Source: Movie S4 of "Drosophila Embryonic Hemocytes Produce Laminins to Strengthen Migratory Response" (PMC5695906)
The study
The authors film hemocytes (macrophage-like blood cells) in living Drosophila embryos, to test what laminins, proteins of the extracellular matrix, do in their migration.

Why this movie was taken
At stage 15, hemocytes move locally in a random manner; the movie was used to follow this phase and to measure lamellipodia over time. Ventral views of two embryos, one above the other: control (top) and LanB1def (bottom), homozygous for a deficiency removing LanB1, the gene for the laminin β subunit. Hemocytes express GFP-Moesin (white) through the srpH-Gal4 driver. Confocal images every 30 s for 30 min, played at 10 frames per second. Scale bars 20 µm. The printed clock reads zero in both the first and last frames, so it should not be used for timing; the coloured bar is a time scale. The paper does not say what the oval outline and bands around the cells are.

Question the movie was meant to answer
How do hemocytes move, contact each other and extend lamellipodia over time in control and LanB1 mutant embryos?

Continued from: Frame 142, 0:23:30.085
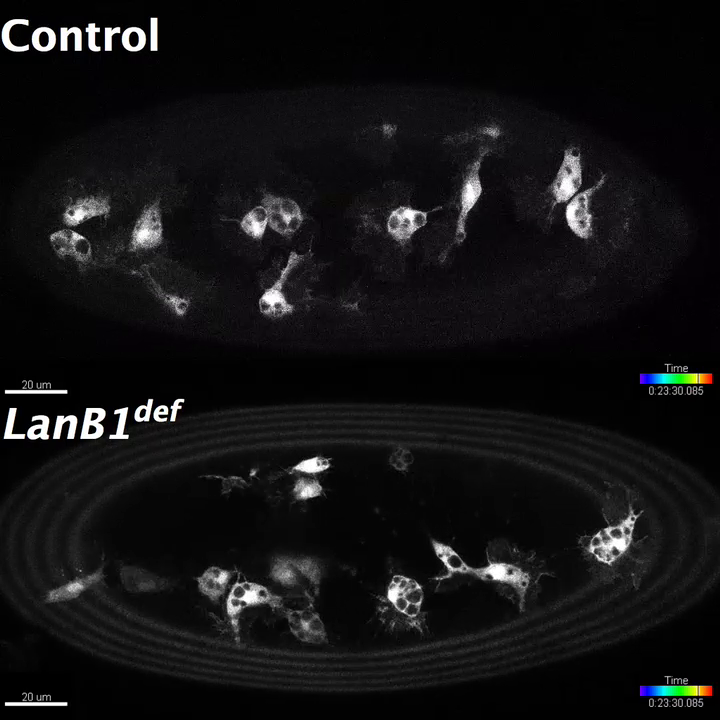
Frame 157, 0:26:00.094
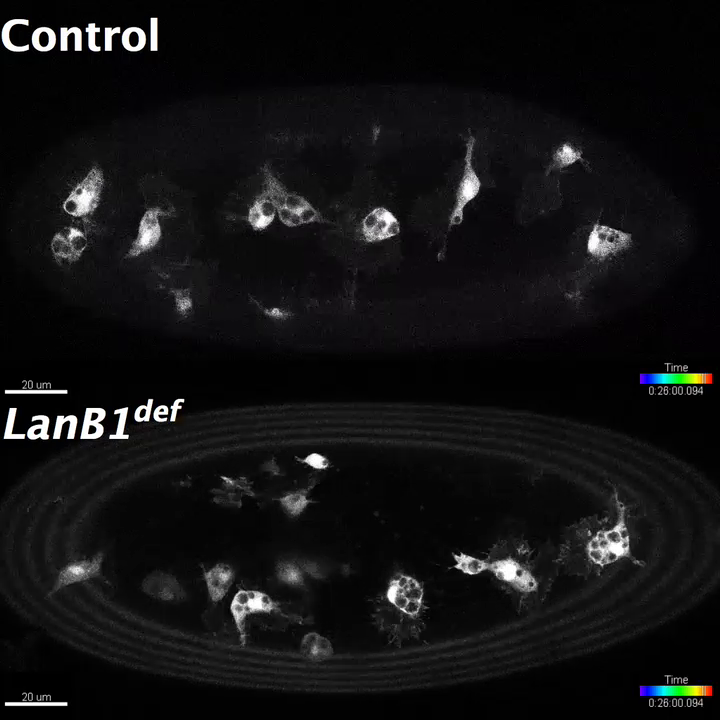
Control hemocytes achieve the lasting separation the tip pair had lacked. Their cleft opens by 24:00, and the bodies then move steadily apart, from roughly 12 to 30 µm between centres. The lower cell sends fine processes away before moving that way, while the upper one rounds up, so both partners contribute, as contact repulsion predicts. The central vacuolated cell withdraws its process by 24:00 and drifts about 7–8 µm from the spindle-shaped cell, toward a neighbour that extends a pointed process to meet it. The thick-armed cell retracts its arm and dims, probably by also changing depth.

Mutant hemocytes separate as well: a vacuolated cell leaves the compact group, moving about 8 µm, and an upper pair widens from roughly 8 to 15 µm. The necked cell instead pulls in its far lobe, shortening by about 4 µm despite spikes on its outer end, suggesting that contraction outweighs protrusive pull. A nearby vacuolated cell spreads a broad, spiky lamellipodium toward it.

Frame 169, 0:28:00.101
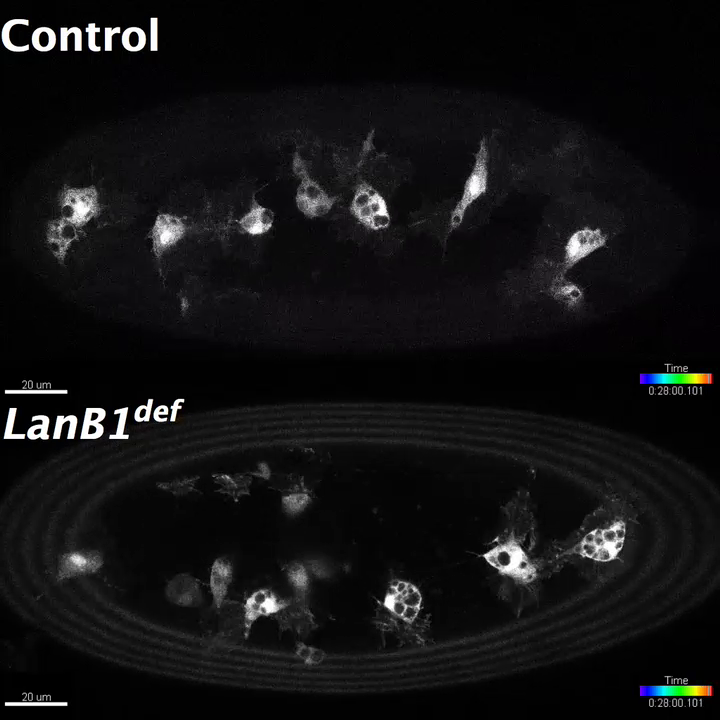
Control hemocytes resolve one contact while forming others. The touching pair beside the central vacuolated cell separates by about 27:00, and their centres go from roughly 12 to 19 µm apart. Their moves fit repulsion, yet each also approaches another neighbour: the vacuolated partner closes on the central cell, while the other faces a rounded hemocyte that has shifted about 6–7 µm toward it behind faint protrusions. The tip pair's separation was less clean than I said: a fine strand spans their gap at 26:30–27:00, either a retraction fibre or a new filopodium. The upper cell then disappears, perhaps into another plane, and the lower one moves about 6–8 µm and links to a small lateral cell.

In the mutant, the necked cell collapses into one compact body by 27:30. Its projected area stays at about 150–160 µm² throughout, as expected if contraction has drawn in the lobes of a single cell; two cells sliding over each other should have shrunk it. It then spreads a large, spiky lamellipodium sideways, and its protrusions meet those of the vacuolated neighbour, so rapid protrusion follows contraction without laminin too.

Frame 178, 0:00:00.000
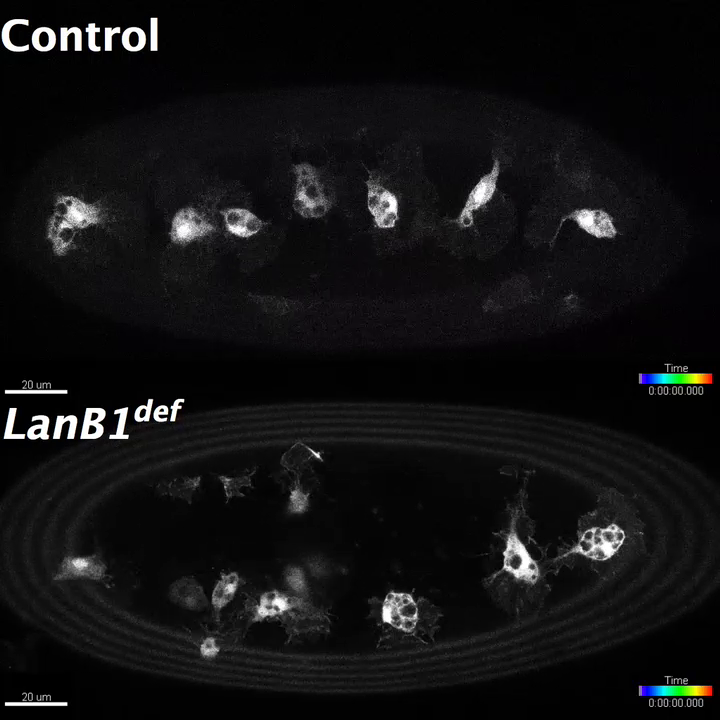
Control hemocytes end the movie still trading one contact for another. The bridge between the tip pair's former lower cell and the small lateral hemocyte stretches into a thin arc by 28:30. A gap breaks it by 29:00, and the departing body, now about 8 µm from its earlier position, trails a curved tail. The small cell dims to a faint sheet, perhaps by changing depth. The rounded hemocyte and its facing neighbour instead close from roughly 29 to 17 µm between centres and nearly touch. The spindle-shaped cell withdraws its fine tip as a broad, faint lamellipodium spreads there.

In the mutant, the compact mass elongates and swaps its lateral spikes for a long process and broad sheet, yet stays linked to its vacuolated neighbour. Other cells spread fans within a minute or so. Lamellipodia and contact release therefore persist without zygotic laminin; whether repulsion, persistence or lamellipodial area differs needs tracking across many embryos, since this single pair shows mixed outcomes in both genotypes.

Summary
Hemocytes crawl beneath the ventral surface by building actin-rich lamellipodia and thin processes, then contracting. In other studies, integrin grip on matrix gives traction and colliding hemocytes repel within a few minutes [PMC4398973]. Zygotic LanB1 loss should block assembly of both laminin trimers: in other work LanA falls severely without it [PMC5714436], although some maternal protein may persist.

Control hemocytes start dispersed and partly linked. A bridge breaks at 4:30–5:30, another at 13:30–14:00, and around 18:30 the central vacuolated cell and its partner lose their link and retreat. Yet the partner meets another cell by 21:30, and the tip pair, in contact from about 7:00, parts at 18:00, touches again by 19:00 and moves apart only after 24:00.

Mutant hemocytes begin with some tightly grouped. They still slide, spread sheets by 8:00–10:00 and release contacts: one column cell leaves at 9:30, and the column's upper two part by 13:30. The group's core pair stays touching, tethered or within a few micrometres from about 4:00 to past 21:00. A stretched bridge collapses to a fine tether at 15:30–16:00, which is lost only at 20:30–21:00. Lateral cells compact by 20:00, and the stretched cell contracts to one body by 27:30 before spreading again. Contacts keep turning over in both embryos to the end.

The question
The movie answers this partly. In both genotypes, hemocytes move irregularly, remodel lamellipodia within minutes, and make, keep and break contacts. Tracked bodies (about 20 tracks each) average roughly 2.0 µm/min in the control and 1.5 µm/min in the mutant. The mutant is slower at every tracking setting tried, but with one embryo each this is only suggestive. Control cells sometimes repolarise and retreat after contact (5:30, 14:00, 18:00–20:00), but some stay together or soon meet others. Mutant cells can also part (9:30, 13:30, 21:00), so contact release persists without zygotic LanB1. Lamellipodia clearly persist too (8:00, 10:00, 28:00 and the last frame). Whether their area or repulsion differs is not settled: control sheets are dim, cells change depth, the mutant signal is stronger, and the sheet area obtained depends heavily on the threshold chosen. Tracking and measuring many embryos is needed.

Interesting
1. Many mutant hemocytes, and some controls, are packed with dark vacuoles, probably phagosomes. A heavier corpse load could slow migration independently of adhesion. In embryos with excess apoptosis, hemocytes are vacuolated and slow, and blocking apoptosis restores speed, but vacuole number itself hardly predicts speed [PMC7428013]. So exposure to corpses, rather than cargo, may matter. Moderately sure of the vacuoles' identity, unsure of a genotype difference. Test by counting vacuoles and corpses, then blocking apoptosis in LanB1 mutants and measuring speed.

2. One vacuolated mutant cell, isolated after 13:30, ends only about 12 µm from its 16:30 position despite showing broad sheets around it. Protrusion may be poorly converted into traction without laminin, or protrusions on several sides may cancel out. Low confidence from one cell. Test by imaging integrin or talin turnover and actin flow, and by restoring LanB1.

3. Contact bridges stretch before release, and partners respond unequally: in controls around 14:00, one retreats while the other keeps its process. In other work, colliding hemocytes couple their actin networks, build tension and retract together, and laser-cutting the link moves the cell body back [PMC4398973]. The mutant's bridge left a tether for about five minutes, so without laminin tension may build or be released less sharply. Low confidence from one bridge. Test by laser-cutting contacts in control and LanB1 embryos, comparing recoil and time in contact, and imaging myosin II.

